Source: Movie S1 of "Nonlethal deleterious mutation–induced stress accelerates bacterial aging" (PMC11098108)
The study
The authors compare wild-type E. coli K-12 BW25113 with single-gene deletion mutants in rich and poor media, and follow single cells in a "mother machine", a microfabricated array of narrow channels that traps cells individually while fresh medium flows past.

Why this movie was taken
It shows example wild-type cells that the authors place in different classes. The medium is not given in the caption; the matching figure examples were grown in LB. Left: overlay of DIC (grey), GFP-Fis, a DNA-binding protein labelling the chromosome (green), and propidium iodide, a dye that enters when the membrane becomes permeable (red). Right: length (µm), GFP intensity and PI intensity against time (hr) for the tracked cell; vertical dotted lines are the authors' event marks. The examples appear to be shown one after another, with the plot axes changing and the clock probably restarting. Images were taken every 3 to 10 min at about 30 °C. Scale bar 2 µm.

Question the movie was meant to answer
How do a single cell's length, chromosome signal and membrane permeability change over its life, and does this differ between cells?

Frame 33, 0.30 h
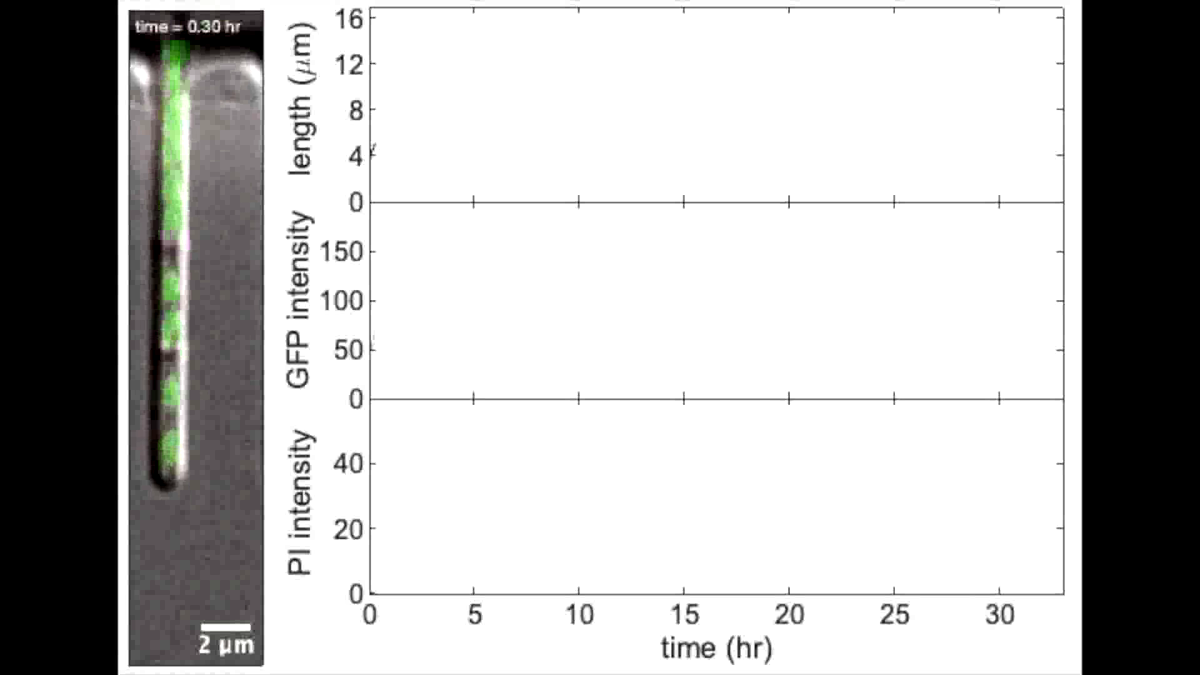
A single file of E. coli is growing in a dead-end channel, where each division pushes daughters toward the open mouth and the flowing medium, while the mother cell at the closed end stays put and keeps its old pole. Each rod elongates by inserting new wall along its sides, replicates and segregates its chromosome, then divides at midcell. Fis binds across the nucleoid, so GFP-Fis reports where the DNA lies and, more loosely, how much tagged protein the cell holds; in other work Fis is abundant during fast growth and falls when growth slows. Propidium iodide is kept out by an intact envelope and brightens on DNA once that barrier fails. Following one mother therefore tests how growth, chromosome state and membrane integrity change up to death, and whether cells take different routes there.

At 0.30 h the mother looks healthy and is cycling. Its Fis signal forms two separate masses, as does its neighbour's, so both have probably segregated sister nucleoids ahead of division. The first length points rise from about 4 toward 5 µm, GFP sits near 50–60, and no PI signal is evident. Nearer the mouth the Fis signal is more continuous, so individual nucleoids and cell boundaries are harder to separate there.

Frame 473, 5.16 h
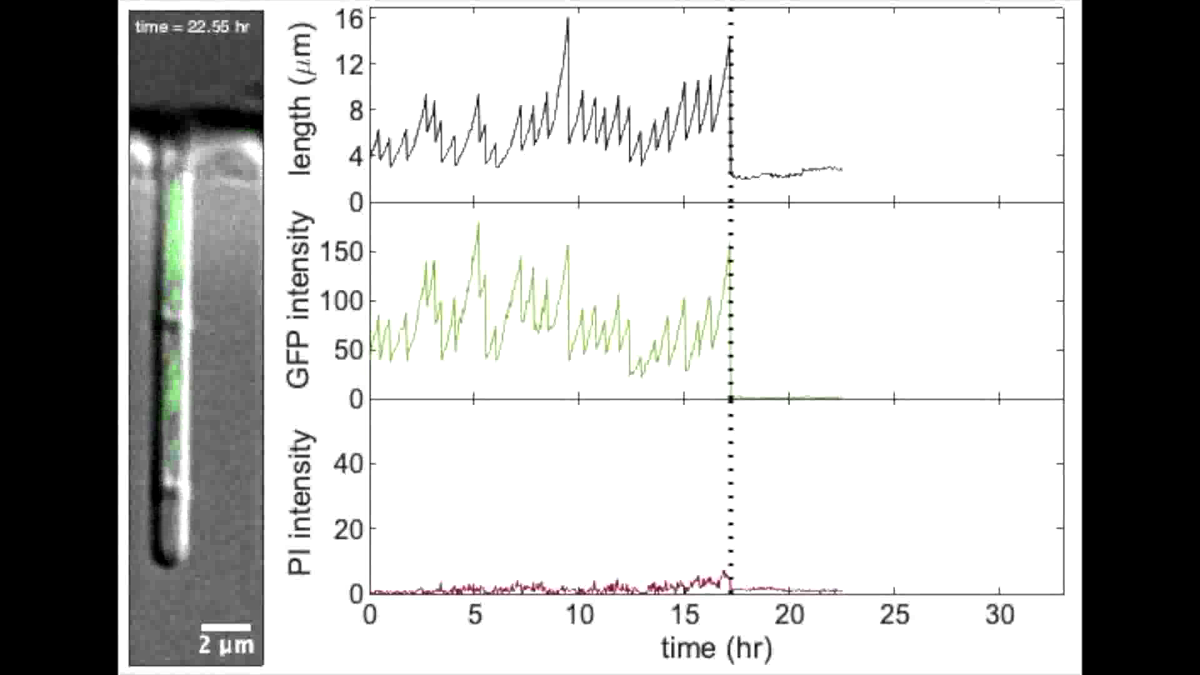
The mother has gone from cycling to a tiny, apparently chromosome-free cell, and by the frame's clock (22.55 h) it has spent about five hours in that state. For 17 h it repeatedly elongated and divided. Total Fis signal rose and fell with length, as expected if DNA is shared between daughters. Near 9.5 h it filamented to 16 µm, then divided back to about 5 µm with Fis falling in proportion, so it recovered.

From about 15.3 h Fis was often missing from the last 2–3 µm at the old pole, against roughly 1 µm before, although the cell kept dividing. At the marked event near 17.2 h it reached about 14 µm, and the division left a 2 µm compartment at that pole with Fis near zero. The septum therefore probably cut off a pole the nucleoid no longer reached, leaving the DNA in the sister. Loss of a GFP-Fis plasmid could also darken a cell, but in the study's companion movie such a cell keeps dividing, whereas this remnant lengthens only to about 3 µm without dividing, perhaps on inherited proteins. PI stays low, but with little DNA to bind, that is weak evidence of an intact envelope. Neighbours still carry Fis, so the loss is specific to this cell.

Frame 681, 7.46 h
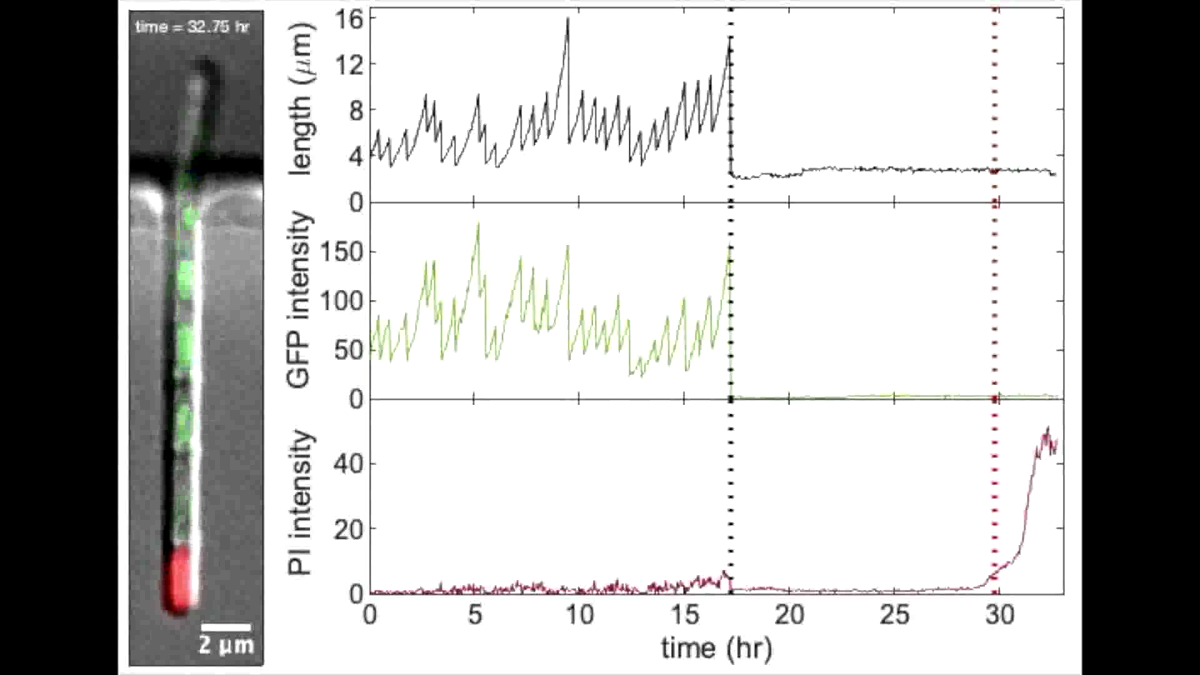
The mother has now lost its membrane barrier, about 12.5 h after its last division, so the end of reproduction and the failure of the envelope were separate events. Through most of that gap it stayed just under 3 µm with almost no Fis signal and flat PI. PI starts creeping up near 29 h (authors' mark about 29.8 h), then climbs steeply after 31 h to about 50 before levelling off. This suggests a small leak followed by wider permeabilization, with dye filling its binding sites. Length dips slightly at the end, perhaps from lost turgor.

Without genes to replace ageing proteins, the cell probably ran down its energy and envelope maintenance. The strong staining corrects my earlier caution: PI had nucleic acid to bind, probably leftover ribosomal RNA, although DNA lacking Fis is not excluded, so the earlier low PI did indicate an intact barrier. Neighbours keep Fis-labelled nucleoids and exclude PI, arguing against a channel-wide insult.

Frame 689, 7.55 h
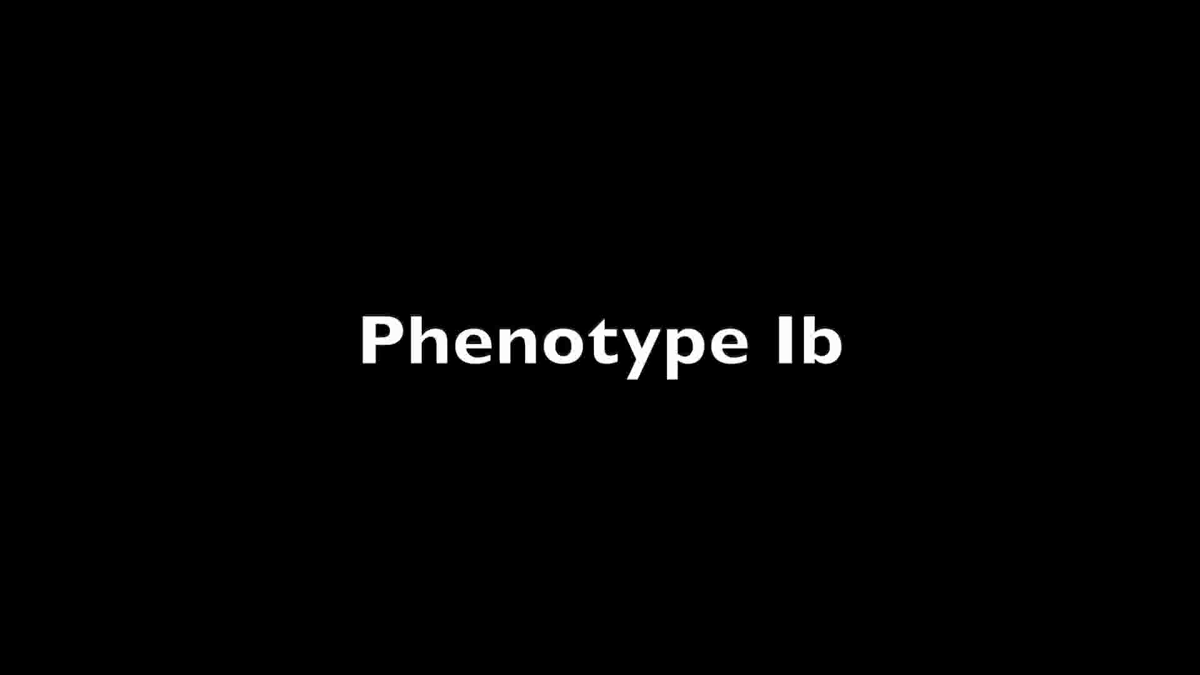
No living cell is shown here, so the biology has not moved on. The first mother, introduced as Phenotype Ia, has a record that ends at 32.75 h, with its envelope permeable, PI near its plateau and Fis still almost absent, while its neighbours kept their Fis-labelled nucleoids.

The authors now introduce a cell they class as Phenotype Ib. The shared "I" suggests a variant of a related route, but the label alone does not say what differs. The next mother can test whether cells in the same medium stop dividing and lose their membrane barrier in the same order. The useful comparisons are whether it keeps its Fis-labelled chromosome after its last division, whether it stays small or filaments, and how long it excludes PI. If Fis persists after division stops, chromosome loss cannot be the only way a wild-type mother's reproductive life ends.

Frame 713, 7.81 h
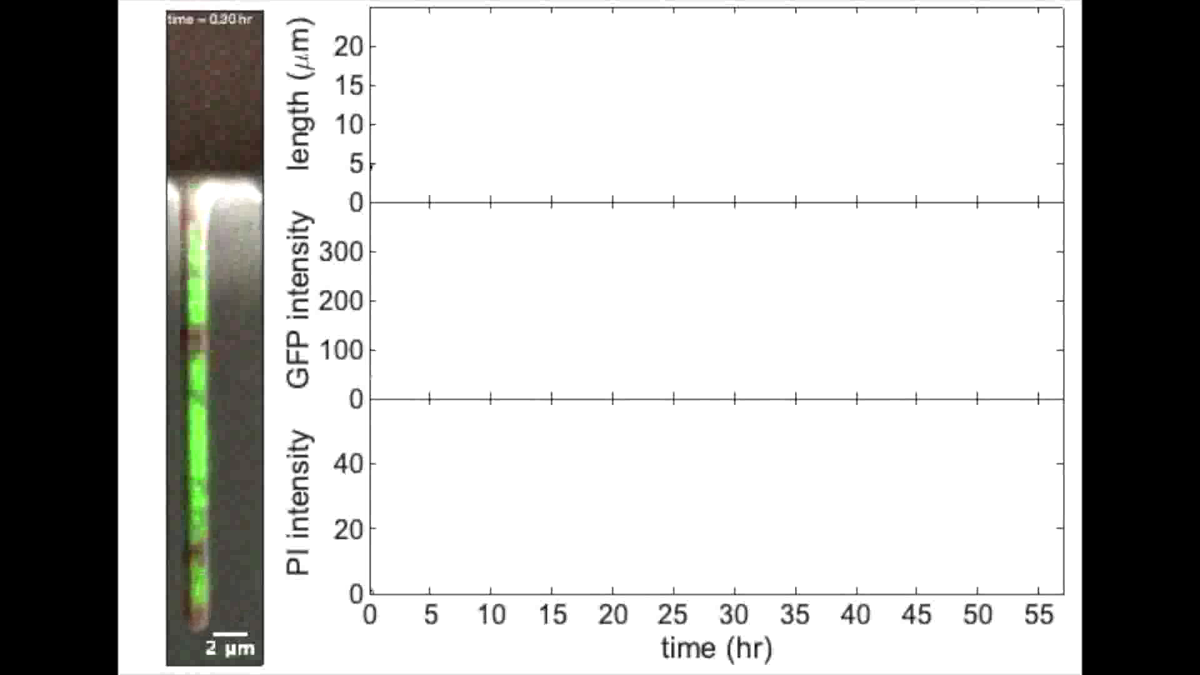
A second mother starts out as an apparently ordinary, intact, growing cell; the clock has restarted at 0.30 h, so this is a new life, not a recovery of the first. She is about 5 µm long, with total GFP near 50 and PI close to zero, much like the first mother at the same age. Whatever later separates the two classes is therefore not obvious in these measurements at the start.

Her Fis signal forms one main mass about 3 µm long, so she probably carries a single nucleoid or sisters not yet clearly separated. A Fis-free cap of roughly 1–1.5 µm lies at the old pole. DNA-free poles are normal in E. coli, and in other work protein aggregates collect there, but none can be identified here. Her neighbours also carry bright Fis.

The axes reach 57 h, 25 µm and nearly 400 GFP units. If scaled to this cell, they hint at long filaments and Fis-rich DNA to come, but none of that has happened yet.

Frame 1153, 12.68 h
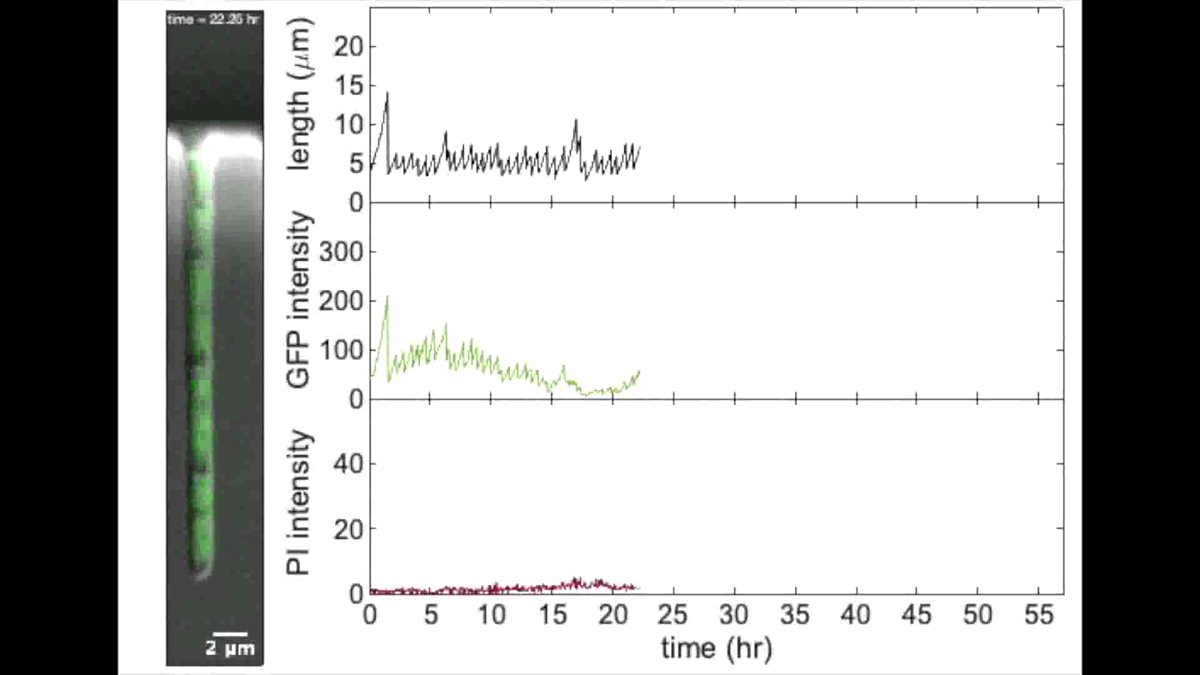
The second mother is still growing and dividing at 22.25 h by the frame's clock, past the age at which the first became a small Fis-poor cell. She first filamented to about 14 µm by 1.5 h, then divided back to under 4 µm. That elongation implies a doubling time near 40–45 min, close to her later division interval, so division was delayed while growth continued; the cause, perhaps DNA damage or loading stress, is not shown. She also recovered from smaller delays near 6 and 17 h.

Her Fis signal fades from about 6 h to almost nothing near 18 h, then climbs back to roughly 55. She kept dividing and the neighbours dimmed and recovered with her, so chromosome loss is unlikely. Focus or illumination drift is probable, though a shared drop in Fis cannot be excluded. Low Fis signal therefore suggests DNA loss only when neighbours stay bright, as the first mother's did. PI rises by only a few units before easing, so her envelope appears intact.

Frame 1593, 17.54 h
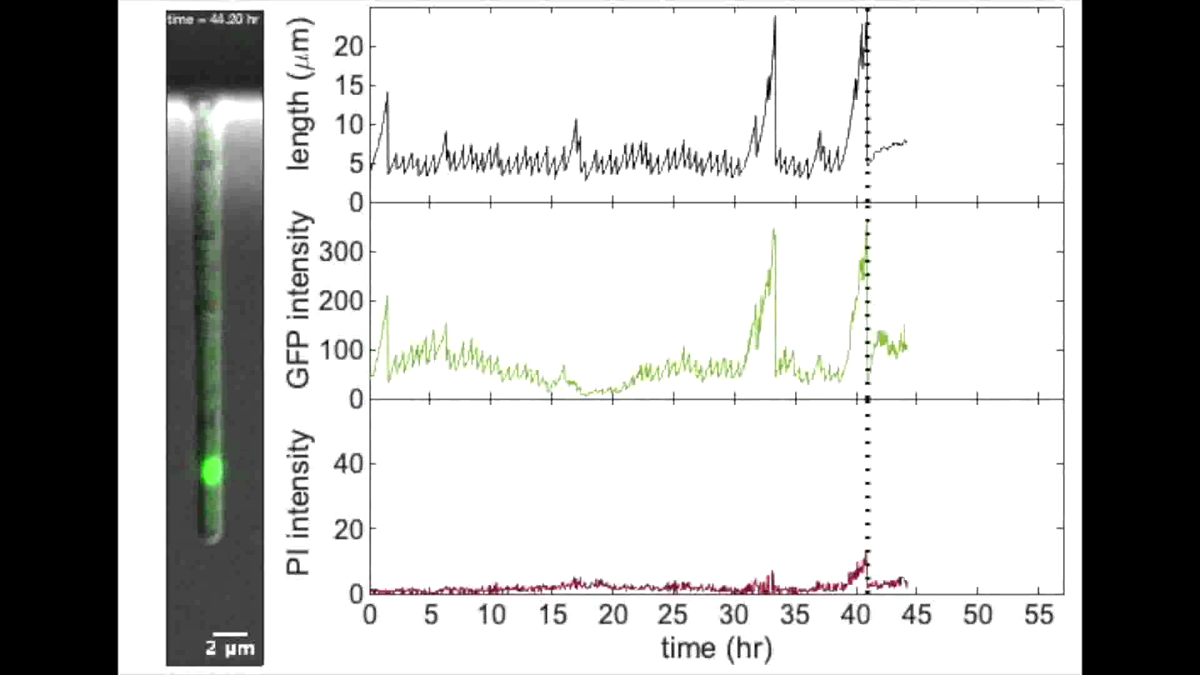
The second mother has stopped dividing while apparently keeping a chromosome, so DNA loss is not the only route out of the cell cycle. She cycled normally until about 31 h, filamented to 24 µm, divided back to 5 µm and recovered. A second filament reached about 23 µm by the mark near 41 h, still growing fast, then division left a 5 µm cell at the closed end. That cell grew to about 7 µm within an hour but only to about 7.8 µm over the next two, without dividing.

Fis was spread along the filament until about 40.9 h, but from about 41.2 h it sat in one compact mass near midcell. Total Fis still rose from about 75 to 125 in the first half hour, so she was probably still making protein, then settled near 100. The nucleoid has probably condensed and failed to segregate. DNA damage is a good candidate: in other work, double-strand breaks pull E. coli DNA into a dense midcell mass within 20–30 min (PMC12462666). Blocked replication, or Fis clustering without DNA compaction, is not excluded. PI rose to about 12 with the filament but fell at division, tracking size rather than a lasting leak. Her envelope still appears intact.

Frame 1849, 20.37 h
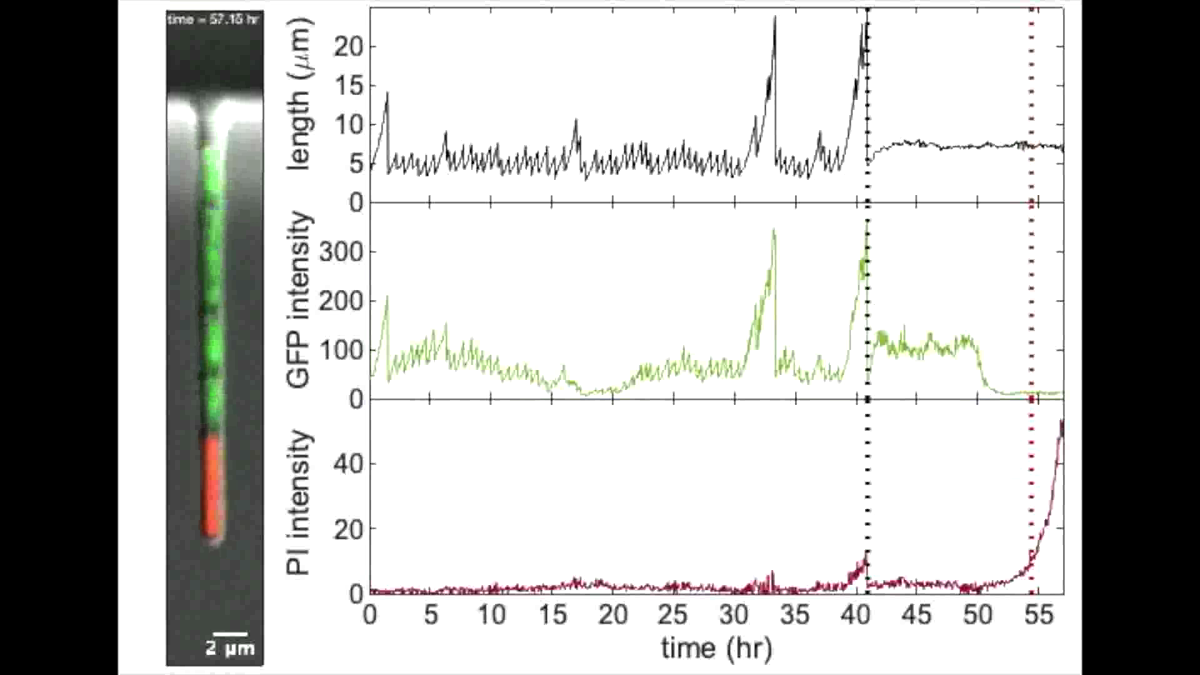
The second mother has died in stages: growth stopped first, then the Fis-labelled mass was lost, then the membrane barrier failed. She shortened slightly from nearly 8 µm to about 7 µm by 47 h and stayed there without dividing. Her compact midcell mass held a total GFP signal near 100–130 until about 50 h, then shrank in place and faded to about 10 within roughly two hours. The channel dimmed again at that time, but neighbours were about as dim near 44 h, when her mass still gave about 100, and they brightened after 56 h while she did not. The loss is hers.

Simple release of Fis from DNA should have kept total signal, so the protein was probably degraded, perhaps along with a damaged chromosome; pH quenching of GFP is possible. Leakage is less likely, because PI, much smaller than GFP-Fis, rises clearly only after about 52 h (mark near 54.4 h), then passes 50 and is still climbing. It stains most of her length, suggesting RNA or dispersed DNA. PI entry follows her last division by about 13.5 h, close to the first mother's 12.5 h, so losing the chromosome at division need not set that delay.

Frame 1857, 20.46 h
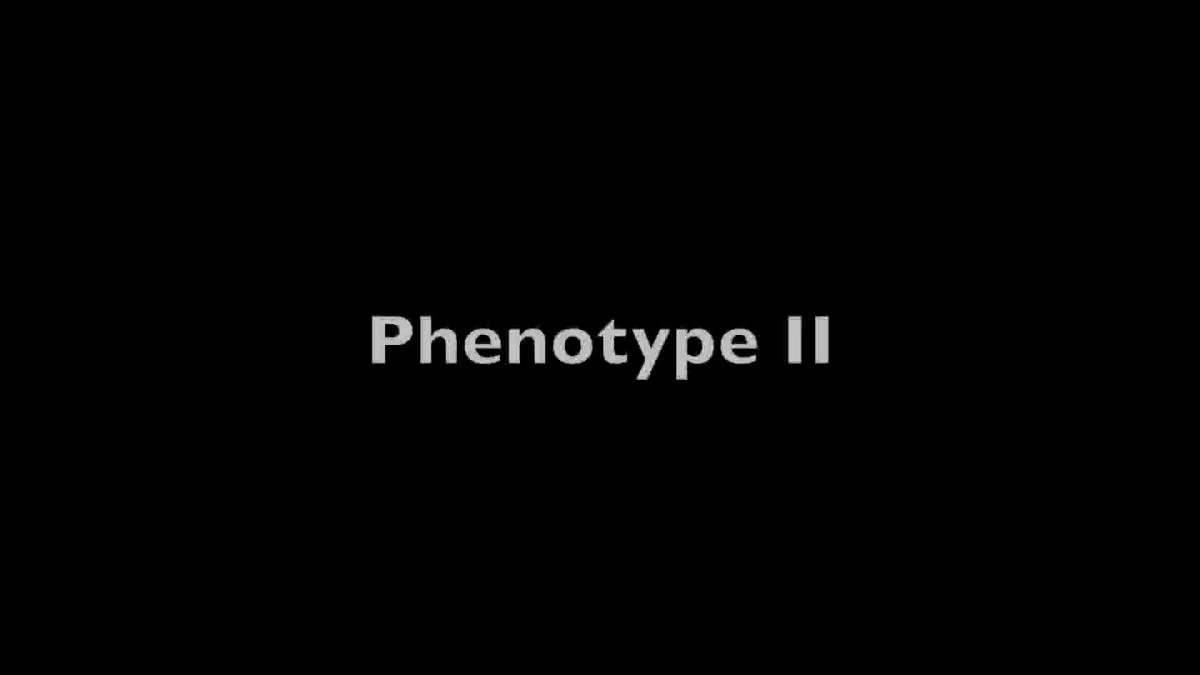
No cell is shown here, so the biology has not advanced. The second mother's record stops at 57.15 h, with PI still rising steeply, so unlike the first mother she was not followed to a plateau of dye uptake.

The authors now turn to Phenotype II, and the new numeral suggests a more basic difference than the one between the two "I" cells. Those two shared a sequence: a filament divided, the mother left at the closed end never divided again, and her envelope still excluded PI for 12–13 h. They differed in whether she kept Fis-labelled DNA at that last division. That long, intact, non-dividing state is probably what unites class I, though one cell of each kind cannot prove it.

A contrasting cell might lose its membrane barrier while still growing, with little or no delay. If so, PI should rise while Fis and length are still near cycling levels, pointing to sudden envelope failure rather than slow decline after arrest.

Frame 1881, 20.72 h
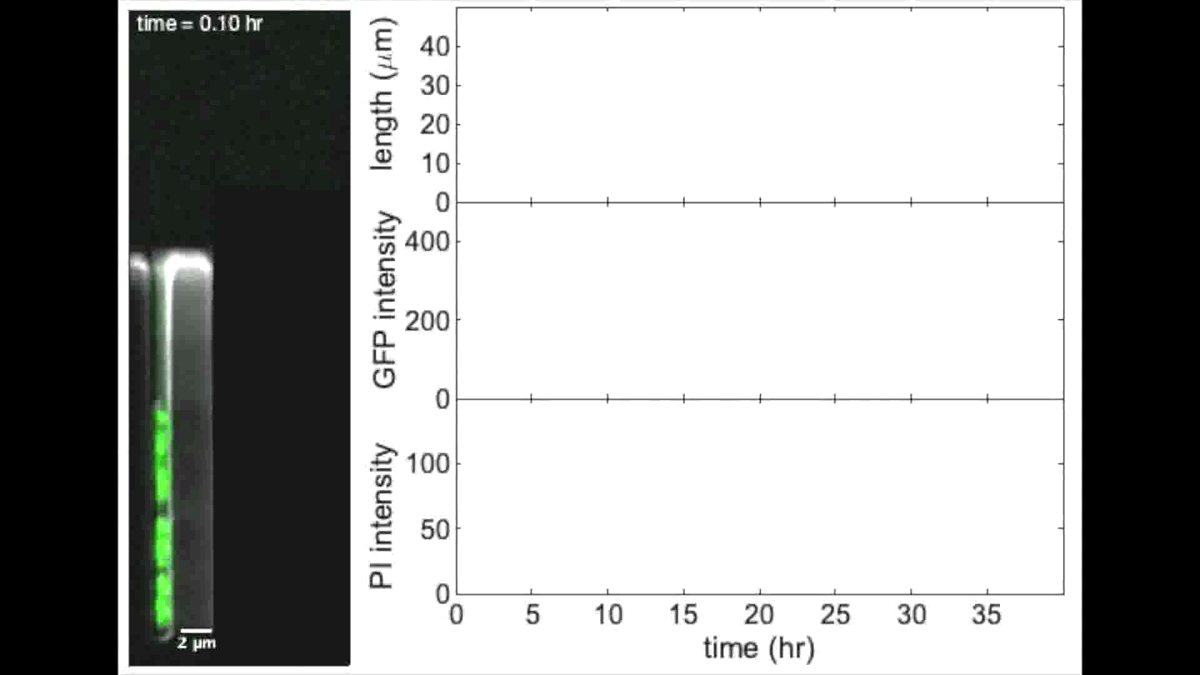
A third mother begins with an intact-looking envelope and well-organised DNA, so nothing here yet sets her apart from the class I cells; the clock has restarted at 0.10 h and no measurements are plotted. Fis marks two masses of about 3 µm at the closed end, separated by a narrow gap. They are probably sister nucleoids in a mother close to division, or the nucleoids of two cells that have just divided, because the septum cannot be resolved. Two more Fis masses lie toward the mouth, and no PI staining is evident in any of them. The outer third or so of the channel lacks Fis-labelled cells, so growth has probably not yet filled it after loading.

If the axes are scaled to her life, it ends before 40 h and includes a filament above 40 µm, longer than the roughly 24 µm channel. That would weaken my guess that she dies near cycling length, and suggests membrane failure during or after extreme filamentation.

